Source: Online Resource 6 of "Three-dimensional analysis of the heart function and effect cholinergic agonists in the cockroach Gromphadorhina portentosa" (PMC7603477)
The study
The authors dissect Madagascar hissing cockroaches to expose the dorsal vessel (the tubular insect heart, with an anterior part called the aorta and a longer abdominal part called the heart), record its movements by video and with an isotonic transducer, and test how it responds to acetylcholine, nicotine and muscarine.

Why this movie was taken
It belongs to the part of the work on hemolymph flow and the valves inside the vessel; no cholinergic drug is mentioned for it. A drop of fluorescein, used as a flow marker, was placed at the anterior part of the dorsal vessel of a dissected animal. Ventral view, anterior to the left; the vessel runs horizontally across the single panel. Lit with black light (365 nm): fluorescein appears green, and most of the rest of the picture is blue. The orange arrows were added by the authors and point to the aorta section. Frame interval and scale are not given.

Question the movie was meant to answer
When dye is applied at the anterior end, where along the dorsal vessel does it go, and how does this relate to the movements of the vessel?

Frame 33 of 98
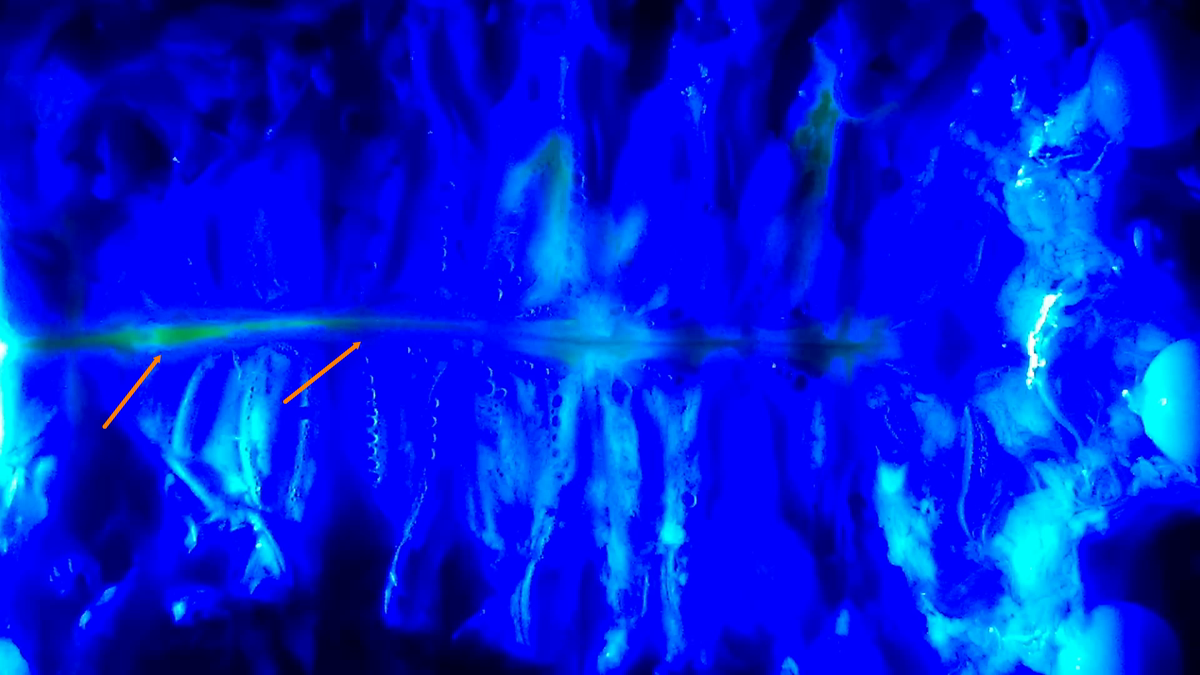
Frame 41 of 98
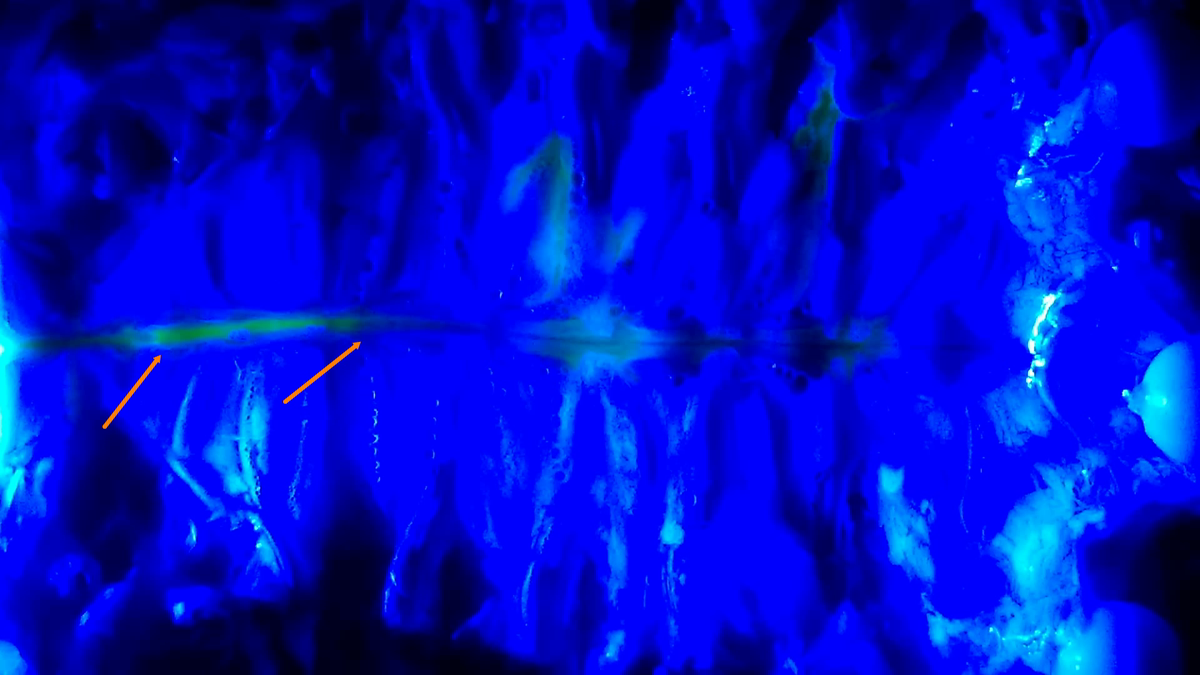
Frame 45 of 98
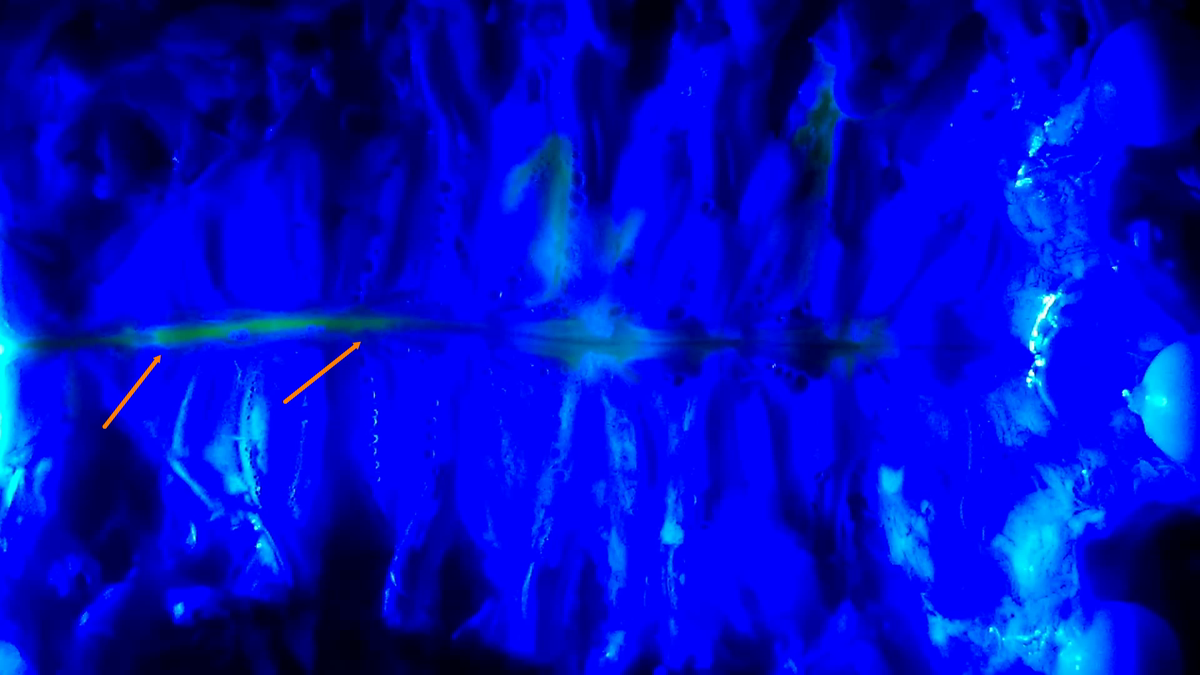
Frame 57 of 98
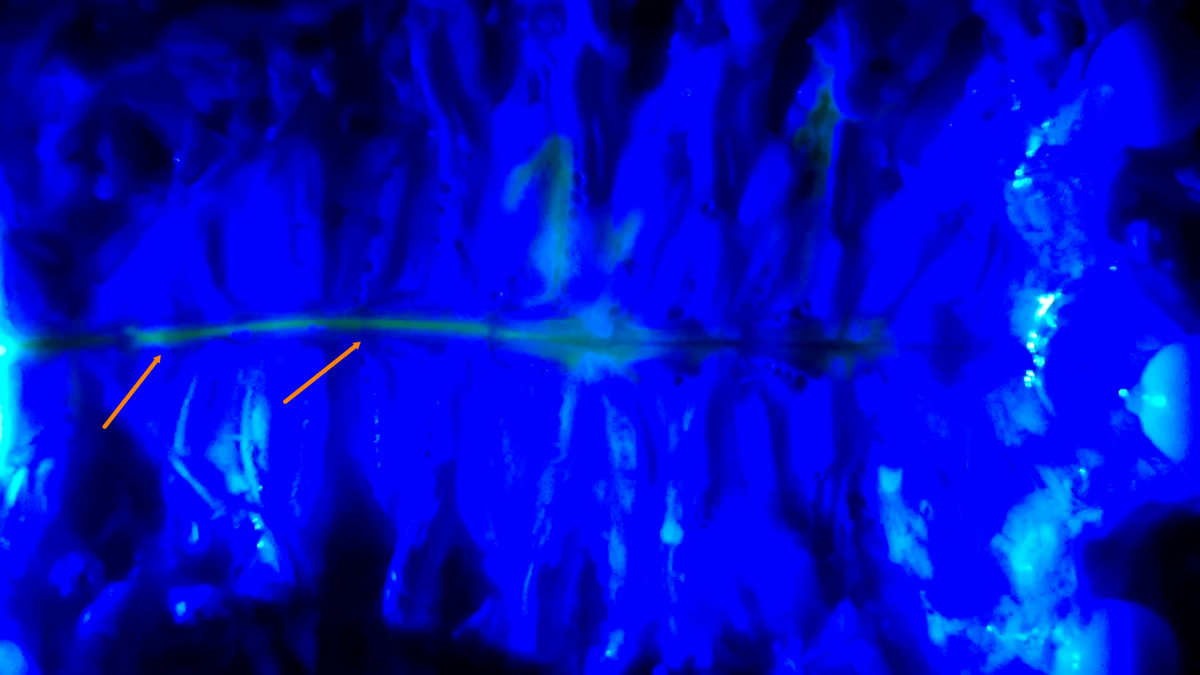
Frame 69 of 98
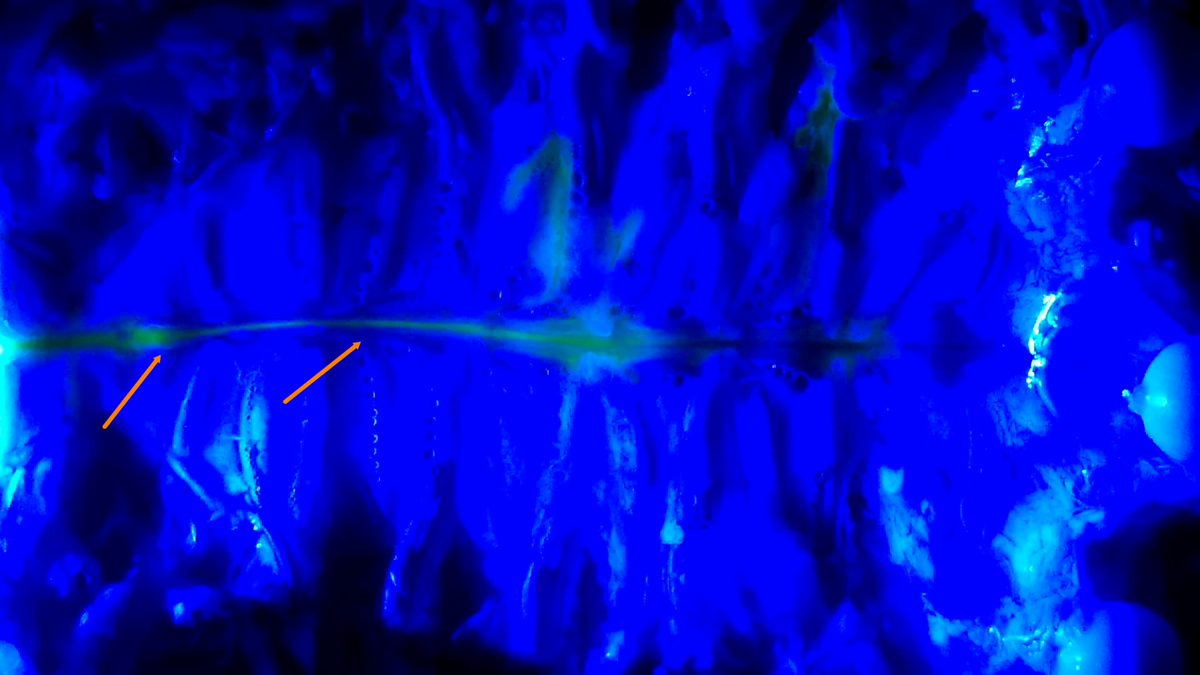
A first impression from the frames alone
Widening and narrowing both spread from the head end backward, like a reversed peristaltic wave. Seen: the second filling widens first just behind the first arrow and then toward the second (frames 31-47). The later thinning starts at the first arrow, reaches the second, then runs behind it (frames 57-88). In the last frames the front reloads while the aorta at the second arrow is still a faint strand. Established: insect hearts usually pump toward the head, and in several holometabolous insects the beat periodically reverses. Inference: a backward-running wave of relaxation followed by contraction would explain both sequences. Passive filling and emptying by a moving slug would give the same order, because only dye and not the wall is seen.

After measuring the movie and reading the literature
Cockroach aorta dye thins backward after sloshing forward
In one dissected hissing cockroach, dye drawn in at the head end forms a column that thins from the head end backward, but between the two fillings a slug of dye also moves toward the head, so the vessel sloshes both ways and the cause, muscle or passive filling, is not shown.

What decides between muscle and passive filling is the vessel wall, and it is not visible here. There is also no frame interval, no second animal and no control without a drop. The mechanism is therefore untested.

An insect's dorsal vessel normally sends hemolymph toward the head. In this opened hissing cockroach, dye placed at the front ran backward along the aorta, and the first reader saw both widening and thinning spread from head to tail.

Thinning does so in 2 of 2 complete cycles, clearly in one. In the second cycle, after the camera's brightness has settled, the dye column halves its width first behind the first arrow and last near the heart, at about 10 px per frame (r=0.92). The order survives threshold changes overall, but at the loosest threshold the front part loses it. Width falls before brightness in 29 of 30 positions. A new control dimmed the early profiles to the later brightness: the real column was thinner in 15 of 15 positions for plausible black levels. Closure of the lumen is thus favoured over fading, though still inferred.

Widening is less secure. Its half-rise has no order and coincides with an exposure change; only the moment of greatest width moves backward.

Two points were missed. Just before and overlapping the second filling, dye moves toward the head, its peak passing from x=540 at frame 17 to x=300 at frame 33 (r=-0.94), and its tail clears roughly back to front. This is one event, partly within the exposure ramp, but it speaks against a vessel simply running in reverse. And the last reload begins in mid-aorta, not at the first arrow.

I had read the front segment as a chamber pushing dye backward in every filling. Step-by-step timing weakens that: the exchange is clean mainly in frames 3-11 and 91-97, correlations are only -0.2 to -0.3, and at frames 57-73 the segment fills while the aorta empties, as ordinary headward ejection or fresh dye would give.

I put front-to-back closure at 0.7 and an active backward contraction wave at 0.35. Passive loading of an opened elastic tube is equally likely (the standard preparation removes the head).

The authors report diastolic filling and a blocking valve, and argue for forward-only flow and no reversal in the heart. No figure shows this experiment. Nearest elsewhere, the mosquito heart reverses but its aorta contracts forward only, and grasshopper hearts show oscillating flow without sustained reversal. The order of thinning and the forward return are what remain new, in one animal, and wall tracking is the test they need.

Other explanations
1. Passive loading: a drop at the open front raises pressure, an elastic tube fills and recoils in that order (0.35). For: the standard preparation removes the head. Against: repeated fillings and a forward return without a visible new drop. Not excluded.
2. Ordinary forward pump: dye sucked in at diastole, ejected headward at systole (0.25; the authors give the diastolic filling). For: return at frames 17-33 clears back to front; chamber fills while the aorta empties at frames 57-73. Against: cycle 2 thins front to back, while a forward wave should empty the rear first.
3. Washout or dimming without closure: against, 15 of 15 columns thinner than the dimming control. A clear layer along the walls with dye confined to the axis could still mimic closure.
4. Camera exposure: explains threshold widening at frames 28-45, not later thinning.
5. Body shift of about 2 px at frames 50-57 in lower-left tissue: too small and brief.
6. Forward-and-reverse playback: rejected; early non-neighbour matches 0.76-0.81 against about 0.95 for neighbours.

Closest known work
Nearest: PMC7603477 (opened), the same movie. Same: dye enters the aorta backward. Left as new: front-to-back order of thinning and one tail-to-head return.
PMC6121077 (passages opened): mosquito heart alternates direction, but its aorta contracts forward only. Differs: here the event is in a cockroach aorta.
PMC2672055 (passages opened): grasshopper heart, no sustained backward flow in two animals, but oscillating flow without net transport; similar to the sloshing, in another region and in intact animals.
PMC7688319 (passages opened): hemimetabolous insects pump forward, holometabolous alternate.
PMC13255750 (passages opened): review of this species; repeats the source study, no reversal described.
PMC13287227 (keyword search only): stick-insect heart; no text on reversal found beyond a reference title.
PMC2944847 (search abstract only): mosquito waves alternating direction.
Sláma et al. 2006 on Periplaneta (no reversal, as cited by the source) and older work on isolated hearts were not reachable.

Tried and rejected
Fixed-threshold widths: exposure-dependent, replaced. Half-rise of widening: no order. A front chamber pumping dye backward in 3 of 3 fillings: narrowed after step-by-step timing. Dimming as the cause of thinning: rejected for offsets up to 100. Playback reversal: rejected. Tissue shift: too small. Intact-animal wave tracking: no wave, no positive control, so no evidence of absence. Supplementary file 8: unusable for timing. First crops missed the vessel.

